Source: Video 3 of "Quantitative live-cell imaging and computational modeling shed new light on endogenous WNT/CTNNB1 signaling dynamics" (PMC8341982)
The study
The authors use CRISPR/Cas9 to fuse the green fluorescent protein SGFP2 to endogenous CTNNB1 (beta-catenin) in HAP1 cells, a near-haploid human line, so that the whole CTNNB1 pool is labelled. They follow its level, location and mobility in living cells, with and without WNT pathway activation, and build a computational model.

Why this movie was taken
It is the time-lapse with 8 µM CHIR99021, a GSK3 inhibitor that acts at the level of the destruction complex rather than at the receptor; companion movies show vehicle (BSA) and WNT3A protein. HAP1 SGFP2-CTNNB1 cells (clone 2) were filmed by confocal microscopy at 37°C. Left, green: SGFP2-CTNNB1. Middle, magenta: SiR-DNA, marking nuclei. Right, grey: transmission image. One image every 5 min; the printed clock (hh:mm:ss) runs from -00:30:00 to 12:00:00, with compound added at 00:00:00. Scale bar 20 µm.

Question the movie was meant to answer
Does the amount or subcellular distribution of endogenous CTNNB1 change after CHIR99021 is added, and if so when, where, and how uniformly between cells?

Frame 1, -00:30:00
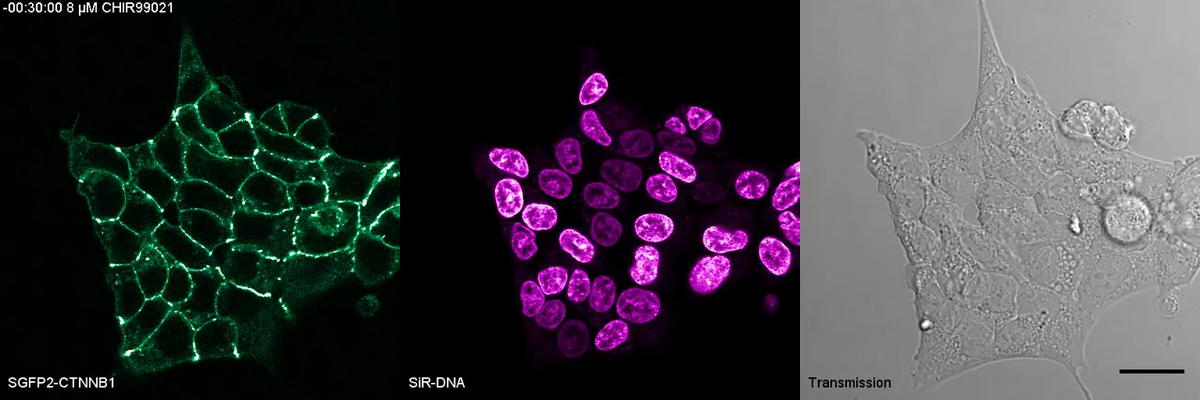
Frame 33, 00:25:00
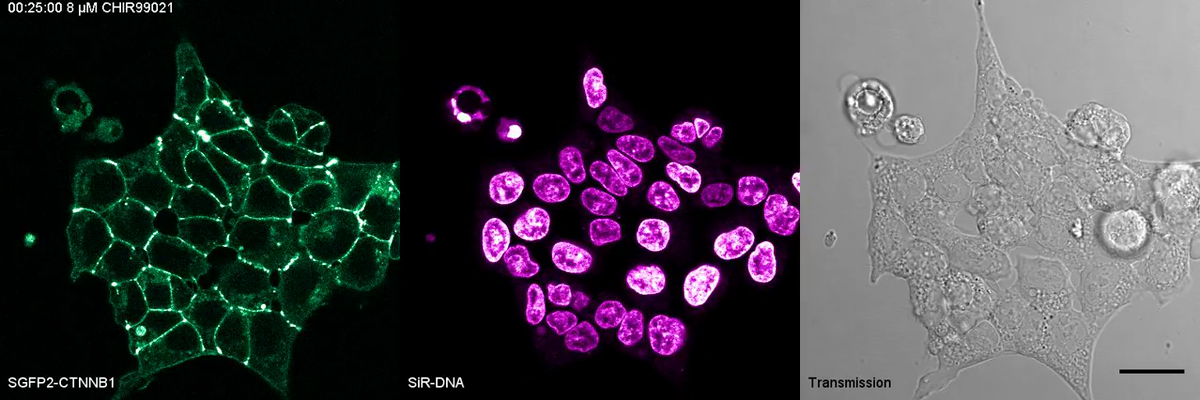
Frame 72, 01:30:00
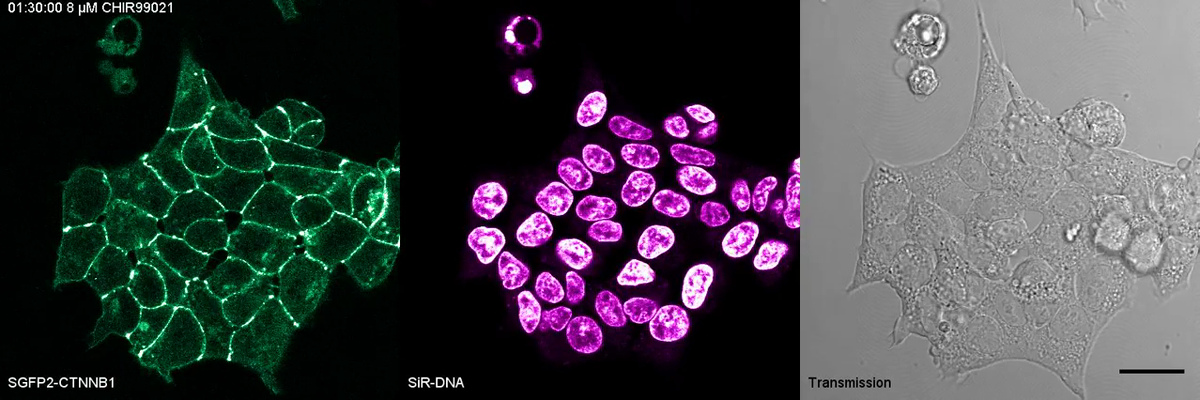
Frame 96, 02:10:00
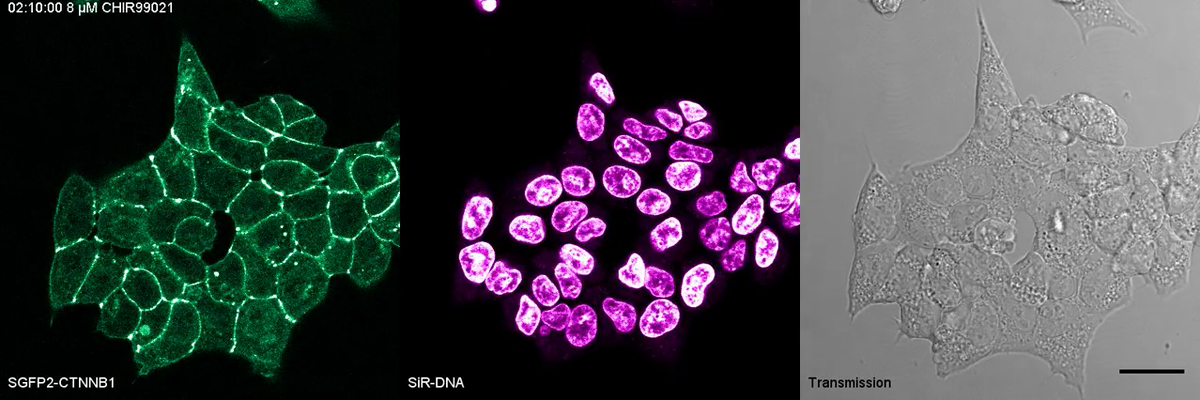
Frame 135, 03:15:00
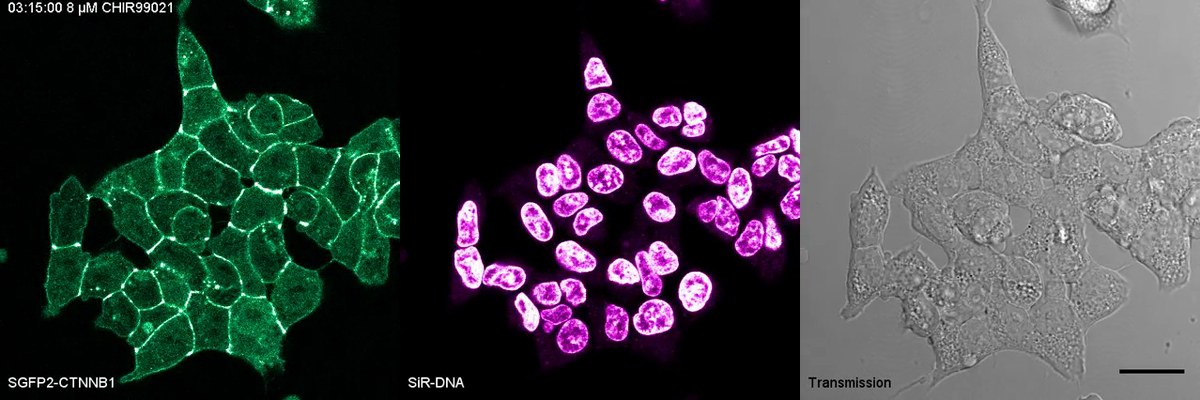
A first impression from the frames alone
The added CTNNB1 pool appears to favour the nucleus modestly, and the ratio shifts over hours rather than minutes. Nuclei start clearly darker than cytoplasm, draw nearly level by about 03:15 and then stay level or marginally brighter. The pooled values cited in the summary (cytoplasm about 2.4-fold, nucleus nearly fivefold, starting ratio about 0.5) imply increments of roughly 1.4 in cytoplasm and 2.0 in nucleus, in units of starting cytoplasmic signal. The added CTNNB1 would then have a nuclear/cytoplasmic ratio of about 1.4, hidden beneath a pre-existing cytoplasm-biased pool. Nuclear transport is generally much faster than this ramp, so the slow ratio change probably follows pool size, for example by saturating a fixed cytoplasmic retention pool. Extra nuclear retention or organelles excluding CTNNB1 from cytoplasm are alternatives.

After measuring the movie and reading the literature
Added beta-catenin leans modestly towards the nucleus
When a drug stops cells destroying beta-catenin, the extra protein appears about 1.4 times more strongly in the nucleus than in the cytoplasm, and colony averages suggest, while single cells support only in part, that the balance follows how much protein has built up.

What could not be tested comes first. There are no untagged cells, no free SGFP2 and no FRAP here, and CTNNB1 level always changes together with pathway state. Mechanism is therefore inferred.

The observation is real. Before drug, displayed nuclear signal is about a third of cytoplasmic; the ratio reaches about 0.7 at 1.5 h and 0.99 at 3.5 h, then stays just above 1. None of 18 dim- and bright-third tracks had a brighter nucleus before drug; 23 of 30 did at 6-8 h. The added signal divides nucleus to cytoplasm at 1.40 (1.28-1.57) in this movie and 1.44 in the authors' pooled medians. It is robust to cytoplasmic pixel choice and to plausible gamma, and membrane blur does not explain the starting cytoplasmic excess. The WNT3A movie shows it and the vehicle movie does not.

Most of this is published. The paper plots ratio and unnormalised compartment signals for this experiment, and models the shift. I did not find nucleus plotted against cytoplasm. When I made that plot from Videos 4-6, all six treated conditions fell near one curve, and the five that decline nearly retraced it. Nuclear signal does not detectably lag cytoplasmic signal, and the ratio half-rises at 1.4 h, before either pool. That argues against slow transport and suits a balance led by abundance.

Single cells give weaker support. Measuring level and ratio in separate frames, I found the expected dependence at 10-12 h of CHIR (rho 0.58, 42 tracks; nucleus brighter in 3 of 14 dim and 13 of 14 bright cells), but no significant dependence in the other six CHIR windows, and in only one of two WNT3A windows, marginally. At similar totals, the CHIR ratio was about 0.90 at 2-4 h, 1.02 at 4-8 h and 0.95 at 8-10 h. So level is not the whole rule. Vehicle cells also fade by about 20%; correcting for it leaves slightly lower ratios on the falling limb. One clone in Fig 3-supplement 2 appears to shift little.

The reader's specific idea, a fixed saturating cytoplasmic pool, has mixed support: FCS slow cytoplasmic CTNNB1 hardly changes with WNT3A (57 to 68 nM), but its fraction rises after 24 h CHIR. The authors' regulated retention and shuttling remains about as likely as a level-led balance.

Verdict: a reproducible, largely published shift. The N-against-C comparison is a small addition, worth testing with free SGFP2, untagged cells, FRAP, and graded S45F expression.

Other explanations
1. Pathway-regulated shuttling and nuclear retention, the authors' account (about 0.4; can coexist). FOR: FCS slow nuclear pool 22 to 86 nM with WNT3A and a model needing both k6/k7 and k9/k8 to change; lowering k3 alone keeps predicted N/C below 1; the time-dependent ratio at similar totals. AGAINST: near-common N-C curve for receptor and GSK3 stimuli, which the authors instead link to CTNNB1 phosphorylation.
2. Cytoplasmic autofluorescence or optical offset as sole cause (about 0.1). FOR: a constant offset gives the same intercept; no untagged cells are shown. AGAINST: flat membrane-distance profile; autofluorescence-corrected FCS still moves from 180/122 nM (cytoplasm/nucleus) to 221/240 nM.
3. Slow nuclear transport (under 0.05). AGAINST: no detectable N-C lag; ratio half-rises before either pool.
4. Organelles excluding CTNNB1 from the cytoplasmic region: untested. Could give an increment ratio above 1 without nuclear binding, but not a baseline ratio below 1 by itself.
5. Dead, mitotic or mis-segmented cells: explain scatter, not the medians (inference).

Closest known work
PMC8341982 (source, opened): same ratio shift in the same cells; attributes it to regulated retention and shuttling. Left as new: the increment ratio and the N-against-C comparison.
PMC5161448 (Kafri 2016, passages opened): live HEK293 cells with stably expressed YFP-beta-catenin, followed in nucleus and cytoplasm for hours with Wnt3a (peak about 3 h, then decline) and LiCl (rising 10-11 h). It reads the parallel nuclear and cytoplasmic decline as changed degradation, not simple shuttling, close in spirit to a level-led view. It differs in exogenous protein; I saw no N-C matched-level test in the passages read.
PMC4108056 (Tan 2014, passages opened): HEK293T, Wnt3A, initial rise of the nuclear/cytosol-membrane ratio and a two-compartment model; cytosol pooled with membrane.
Krieghoff 2006 (not opened, cited): distribution regulated by retention, the direct precedent for the reader's mechanism.
PMC5717399 and PMC3283727: search openings only.

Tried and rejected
Membrane blur as the cytoplasmic excess: rejected. Saturation: negligible. Gamma: dN/dC stays 1.31-1.53. N-C lag of 5-30 min: no better than zero. Single-frame cross-sections and matched-C bins: early r only 0.1-0.5, so replaced by track averages with independent frames. My first reading, that segmentation noise hid the level dependence, was weakened by that better test: at 4-6 h N and C correlate at 0.86, yet ratio does not depend on level. Dim cells at 11-12 h matching average cells at 2-3 h holds for that pair of times but not for cells at 4-8 h.

